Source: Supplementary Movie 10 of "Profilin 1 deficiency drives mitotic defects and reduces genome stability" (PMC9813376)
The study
The authors reduce or remove Profilin 1 (gene PFN1/Pfn1) in human and mouse cells, and make a knock-in mouse carrying a Pfn1 loss-of-function mutation (c.318_321del), then film and stain cells to study mitosis.

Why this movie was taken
It shows the control cells, wild-type (Pfn1 WT/WT) mouse embryonic fibroblasts isolated from embryos at 14.5 days post coitum; a separate movie shows heterozygous knock-in fibroblasts. The cells are untreated and not synchronised, growing in a multiwell plate at 37 °C and 5% CO2. Single panel, phase contrast in greyscale, with no fluorescent marker. 20x objective, widefield microscope, captured as Z-stacks of 10 planes 3 µm apart, one time point every 2 min for about 16 h, played back at 10 frames per second. The yellow clock at top left gives elapsed time (its format changes from seconds to hours:minutes:seconds); the last frame reads about 15 h 22 min. No scale bar is visible in the first and last frames.

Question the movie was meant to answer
How do wild-type fibroblasts behave over these hours, in particular in their shape and in any divisions that occur?

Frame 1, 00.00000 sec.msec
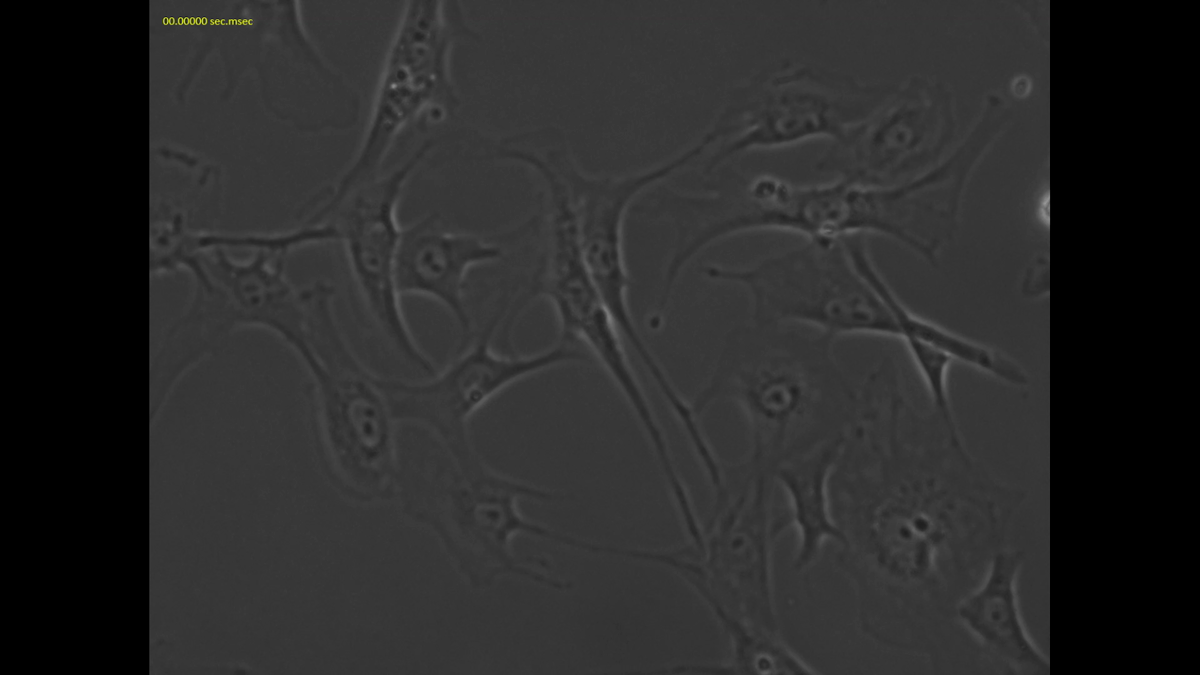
These embryonic fibroblasts carry two working Pfn1 copies, so they set the baseline for how this cell type crawls, rounds up, divides and spreads again. Profilin 1 binds actin monomers, helps recharge them with ATP and hands them to formins and Ena/VASP proteins at growing filament ends. From other work, that supply feeds the lamellipodia and stress fibres of interphase. It also feeds the cortex that stiffens as a cell rounds for mitosis, and the formin-built contractile ring that splits it. The film asks how reliably wild-type cells run this sequence. Phase contrast shows shape, nuclei and nucleoli but not actin or spindles, so those must be inferred.

At the start nearly every cell is in interphase and firmly spread. Many nuclei are intact, with the dark nucleoli that disperse in mitosis. The cells are spindle-shaped or stellate, with concave edges strung between adhesions, as expected when contractile actin pulls against fixed anchor points. Two neighbours extend long, parallel processes, and a very broad, thin cell has granules, probably organelles, gathered around its nucleus. Cells touch and overlap but leave open substrate for migration. No cell is clearly dividing; the bright body cut off by the field's edge could be a rounded cell or a dead one.

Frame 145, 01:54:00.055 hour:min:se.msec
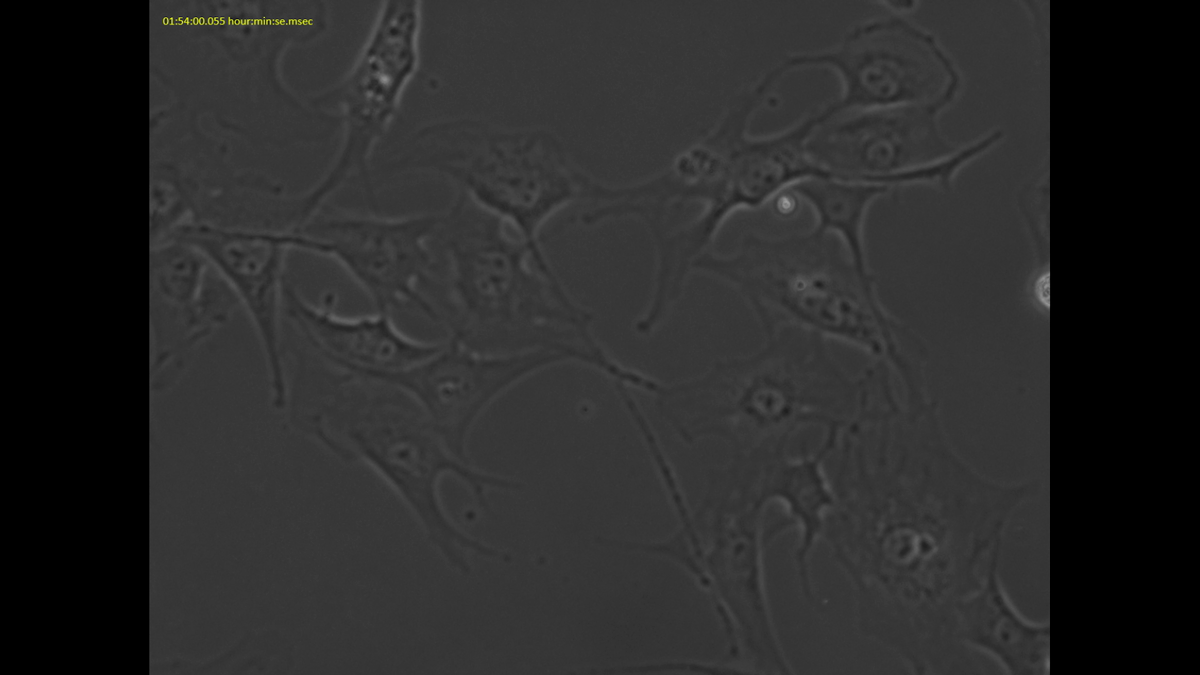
The fibroblasts spent these two hours migrating, and no visible cell rounded up and divided. Spread cells keep visible nuclei and nucleoli, consistent with interphase.

Each cell couples protrusion to rear retraction. Near the crossed processes, one fibroblast withdrew its long arm between about 18 and 38 min and spread into a broad body. Its neighbour moved its cell body up along its own narrow axis until it abutted the elongated cell above, trailing a thin tail. That elongated cell collapsed its fan-shaped front into a narrow process by about an hour. The long-tailed pair shifted their bodies away from their tail ends and spread; one tail shortened, while the other thinned to a beaded thread, suggesting its tip stayed anchored.

Probably, profilin-fed actin assembly pushes the edges while myosin II contraction and adhesion release pull in the rears. The bright body at the field's edge has stayed round throughout, unusually long for a normal mitosis, so a dead or poorly attached cell is now likelier.

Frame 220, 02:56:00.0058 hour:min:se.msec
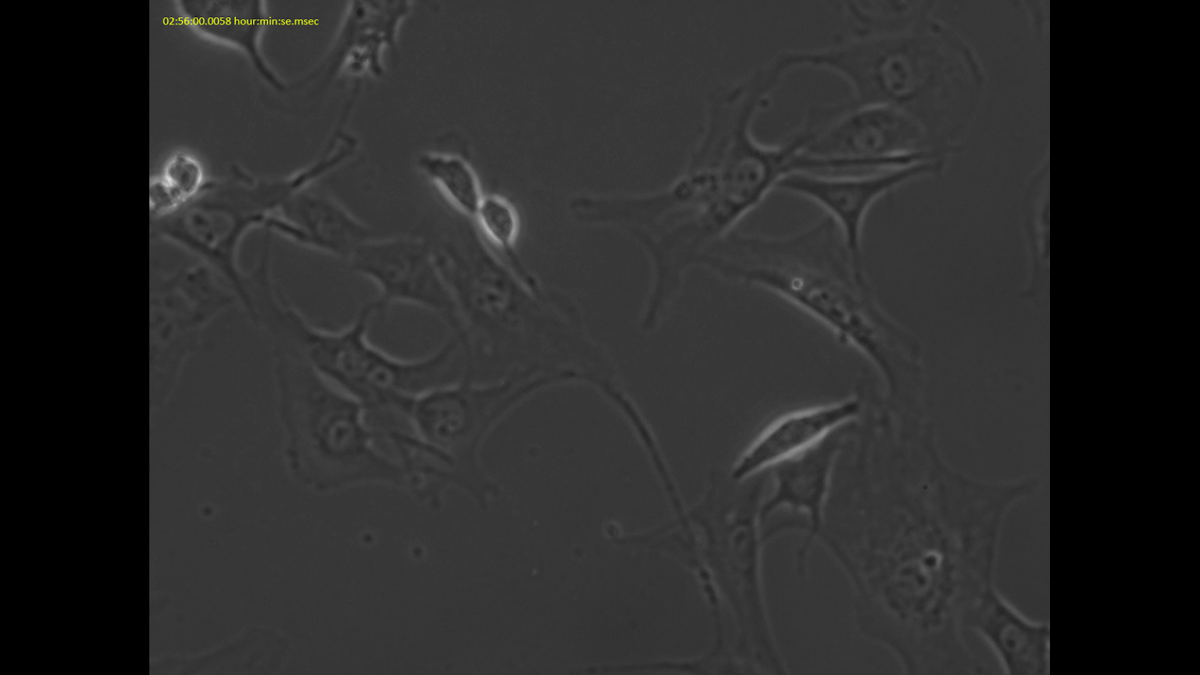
Several fibroblasts now enter mitosis, and at least three divide. A cell in the left cluster, beside the crossing tails, pulls in its margins by 2:14, thickens, and is pinched into two by 2:30. Its daughters flatten from about 2:38 and are thinly spread by 2:56. It never became a full sphere, so adhesion loss was incomplete. The cell above and to its right contracts to a spindle, is furrowed at 2:42 and is two round daughters by 2:46; these are elongating apart at 2:56, still touching.

At the left edge, a third cell rounds into a sphere by 2:50, furrows at 2:52 and is two bright bodies by 2:56. The cell with a ring of perinuclear granules collapses in about 2 min, between 2:46 and 2:48, from a thin sheet into a refractile spindle, probably entering mitosis. A second broad, granule-rich cell next to it stays spread. A flat cell at the top edge also draws in its margins from about 2:44.

Presumably Cdk1 loosens adhesions while cortical actomyosin contracts. RhoA then drives formin-built, profilin-supplied ring filaments at the equator, and renewed adhesion and Rac-driven protrusion flatten the daughters. The previously round edge body left view by about 2:14, consistent with weak attachment.

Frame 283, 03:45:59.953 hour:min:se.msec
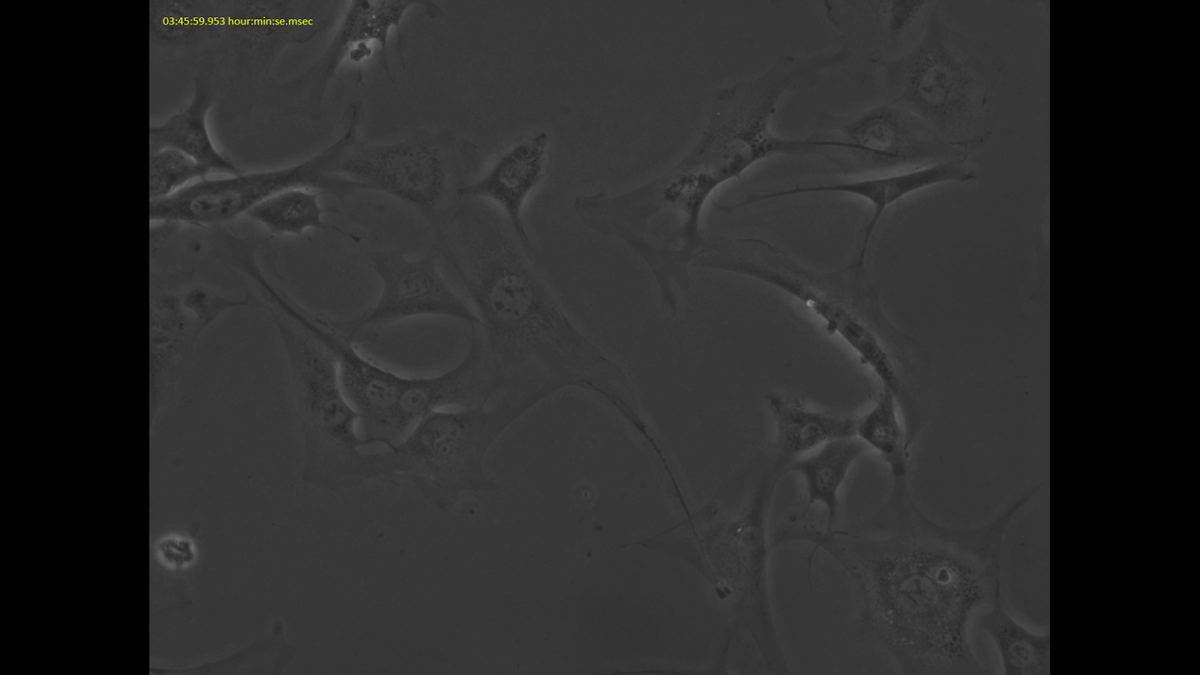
The refractile spindle-shaped cell completes division. It keeps pointed ends until about 3:10, probably through adhesions its cortex has not yet overpowered, is a thick oblong at 3:12 and two round, blebbing bodies by 3:14. Cleavage within about 4 min fits a contractile ring working promptly. Spreading is similarly fast: the daughters lose their blebs by 3:20, flatten apart by 3:28 and extend processes by 3:38. Visible nuclei at 3:46 indicate that nuclear envelopes have re-formed. A narrow link still joins the daughters, so abscission may be incomplete. The second broad, granule-rich cell remains spread below them.

The flat cell at the top edge probably divides too, mostly out of view. It has gathered into a bright body by 3:06, blebs until about 3:10 and is spread thinly again by 3:16, a sequence like that of the divisions seen whole, although no furrow is visible.

The previous pair spread unequally, one daughter becoming thin and broad while the other stays compact and angular. At the left edge, the two bright bodies bleb around 3:06 and settle into neighbouring attached cells by 3:16, strengthening the case for division. Beside them, a flat cell has contracted, leaving thin retraction fibres. It is probably a daughter of the first division, too young to re-enter mitosis, so this is likelier motility.

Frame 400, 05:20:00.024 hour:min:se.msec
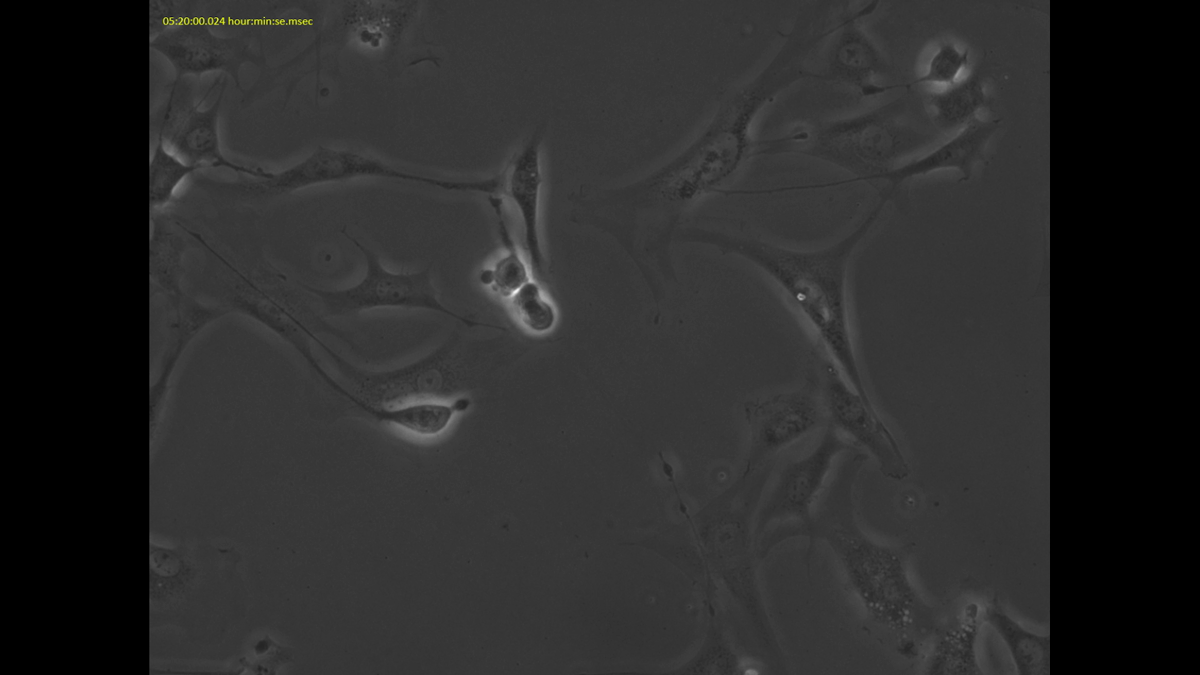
Three more fibroblasts divide. The broad, granule-rich cell gathers into a thick spindle by 4:02, is a rounded body by about 4:10, furrows around 4:26 and forms two bodies by 4:32. Granules appear in both flattened daughters, so its cytoplasmic contents were shared between them.

The long central cell narrows while its nucleoli are still visible at 4:48, suggesting that shape change precedes nuclear breakdown. It is a refractile spindle by 5:04 and two touching round bodies by 5:18, so it probably passes from nuclear breakdown to cleavage in about half an hour. Small blebs bulge from these bodies. In other dividing cells, such blebs form where cortical actin yields to pressure and help relieve it. Apoptosis can bleb too, but two similar-sized halves favour cytokinesis.

At the upper right, a spread cell draws into a thick polygon from about 4:56. It furrows at 5:10 while its corners are still attached, and is two refractile, blebbing bodies by 5:14. By 5:20 one daughter is already flat while the other is still rounded.

A cell at the left edge blebs brightly from 5:04 to 5:10 and then flattens, probably a division mostly out of view. Below the central pair, a spread cell contracts from about 5:08 into a refractile teardrop with a long tail, possibly entering mitosis.

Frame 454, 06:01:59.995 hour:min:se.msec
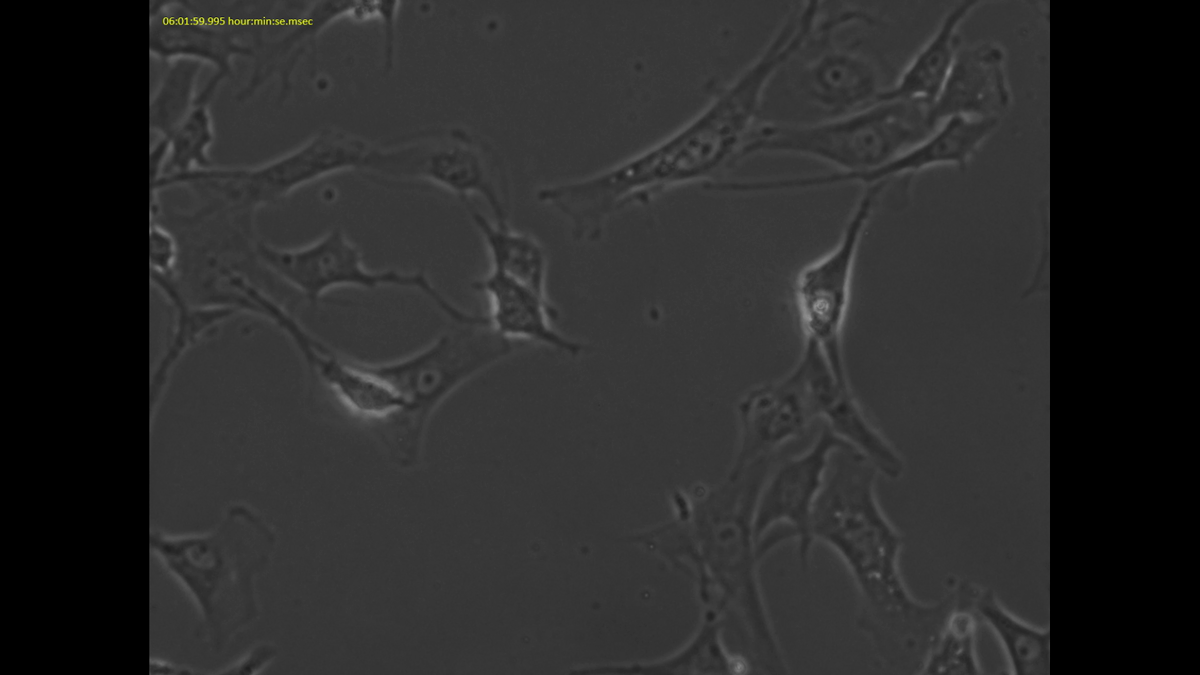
The central fibroblast completes its return to substrate contact after cleavage. Its two round daughters bleb strongly at 5:26, have attached and become angular by about 5:34, then flatten gradually as neighbours. Bleb loss alongside renewed spreading supports cytokinesis over apoptosis. It suggests that the cortex regains its grip on the membrane as Rac-driven actin assembly takes over the edge. The upper-right division also ends well: both daughters are attached by about 5:30 and lie side by side along a bright boundary, with a nucleus clear in one by 5:46.

The teardrop cell attempts to divide, but no second daughter emerges. It draws in its free tip, is a smooth oval at 5:36, erupts into blebs by 5:38 and is constricted into two lobes at 5:42 to 5:46. A bright gap crosses it from about 5:50 to 5:56, yet by 6:00 a single refractile spindle lies there along the old tail. The furrow may have regressed, although a smaller daughter could still be hidden. The broad neighbour showed two nuclei before this began, so its nuclei are not the missing daughters.

The large triangular cell loses its side arm and becomes a refractile spindle between 5:56 and 6:02, possibly starting mitotic rounding.

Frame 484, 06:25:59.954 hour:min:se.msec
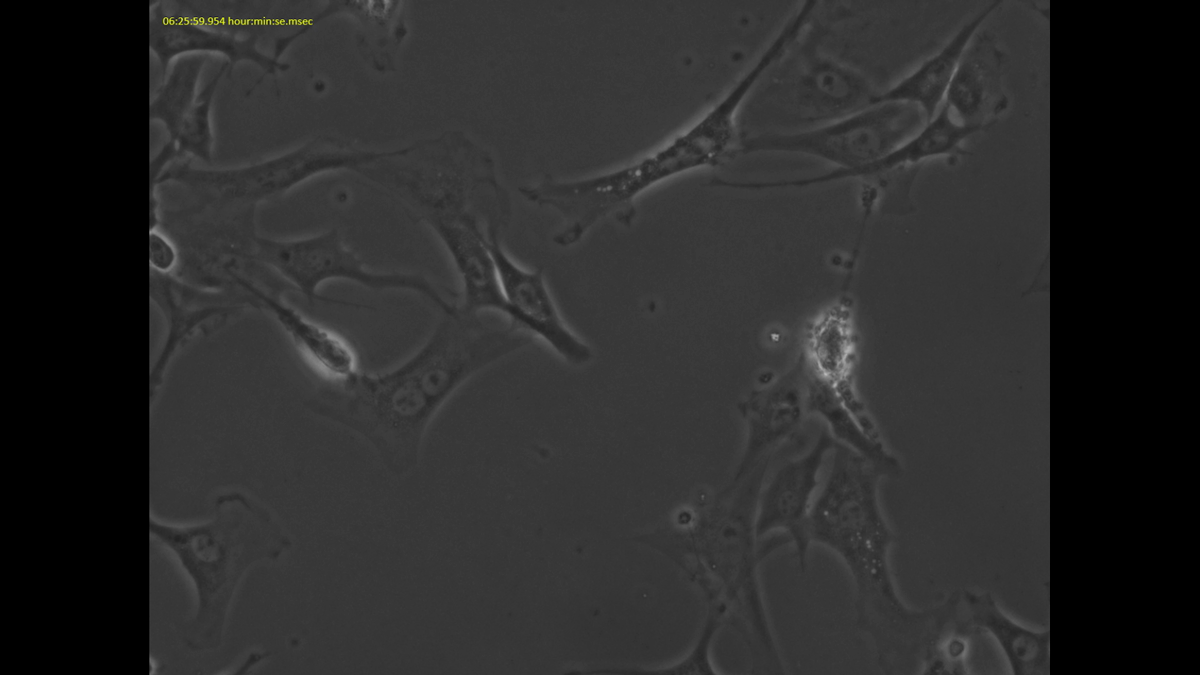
The refractile spindle-shaped cell, formerly triangular, now looks more likely to be dying than entering mitosis, so my earlier suggestion of mitotic rounding is doubtful. Blebs spread along its margins by about 6:06 and cover the body by 6:16, while its upper process thins and breaks into beads. In apoptosis, caspases activate ROCK1, and myosin contraction then drives blebbing and tears fine processes apart. No cleavage has appeared, but blebbing mitosis or forced detachment cannot yet be excluded.

The two central post-mitotic cells appear to lengthen into smooth, parallel spindles, separated by a bright gap, consistent with a return to polarised interphase shape. The teardrop cell draws its body back and condenses again into one refractile spindle, with no sister beside it, so failed cytokinesis becomes likelier. Its withdrawal uncovers both nuclei of the broad neighbour. They already lay side by side there hours earlier, so this neighbour is probably a long-standing binucleate cell.

At the left edge, another cell becomes smoothly oval, possibly early mitotic rounding. The granule-rich upper cell narrows, with granules aligned along its process, probably through contraction of its margins.

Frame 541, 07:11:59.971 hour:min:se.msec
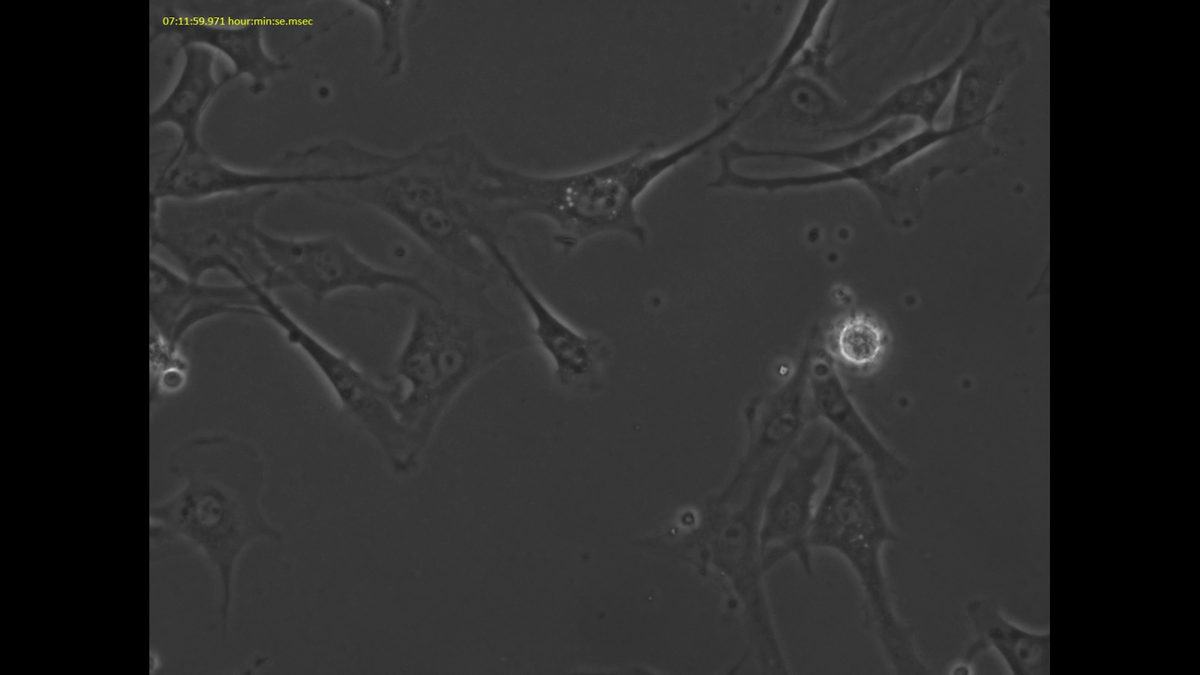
The blebbing cell very probably dies by apoptosis rather than dividing. It loses its beaded processes by about 6:42, sheds small bodies and contracts into a rough, refractile sphere, with no cleavage over nearly an hour. Its neighbours stay spread, so detachment or damage across the whole culture is unlikely. Caspase-activated ROCK1 probably drives the contraction, though phase contrast cannot prove caspase activity.

The teardrop cell re-extends beside its binucleate neighbour as one long, flat spindle, and no sister cell has appeared. Its furrow therefore probably regressed. In that case it should now hold two nuclei, but they are not resolved here.

The two central daughters separate: one spreads thinly with a visible nucleus, while the other carries its body away behind a small ruffled front, drawing out a long tail. Actin assembly at that front probably pulls against a rear that is slow to release.

The granule-rich cell re-spreads around an intact nucleus, so its narrowing was motility. At the left edge, the oval cell partly flattens from 6:30, darkens and shrinks after 7:02, blebs over its whole surface by 7:06 and is displaced along the edge by 7:12 as unequal, bright lobes. Without any furrow, this looks more like death than division.

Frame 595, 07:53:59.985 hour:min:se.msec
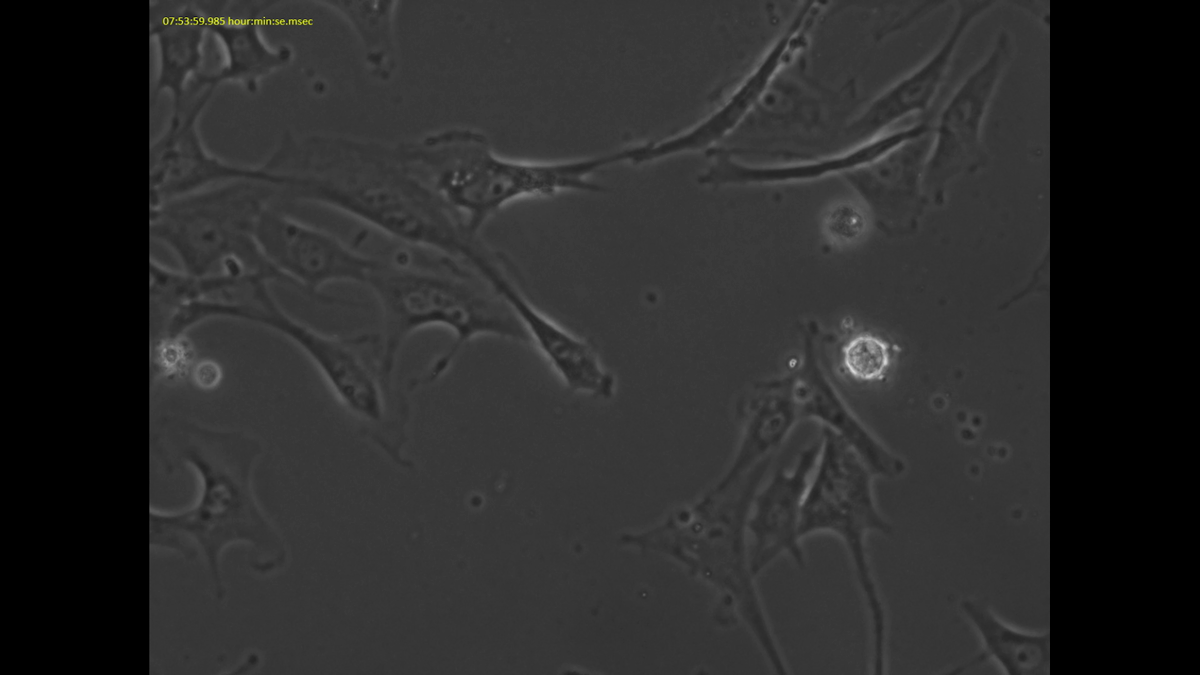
No fibroblast visibly divides in this interval; the attached cells remodel and migrate. The granule-rich cell draws in its lower margins, narrows and moves its body away from the crossed processes behind a ruffled front, most clearly after 7:40. Its rear thins to a strand meeting the neighbouring elongated cell. The broad cell beside the former teardrop pulls its lower arm upward and develops a deep concave edge. Its two nuclei shift together within that one outline, which strengthens the reading that it is binucleate. The teardrop cell shortens, leaving a fine trailing fibre. Probably, actomyosin tension bows edges between surviving adhesions as weaker ones release.

The apoptotic cell stays round and refractile with no sign of re-spreading. A second granular, rounded cell arrives beside the crossed processes by 7:26 and drifts past its neighbours. Its blurred outline suggests it floats above the focal plane, so it is probably a detached, dying cell rather than one rounding locally. At the left edge, the bright bodies remain unequal and round, further favouring death, since earlier daughters flattened within about 20 min.

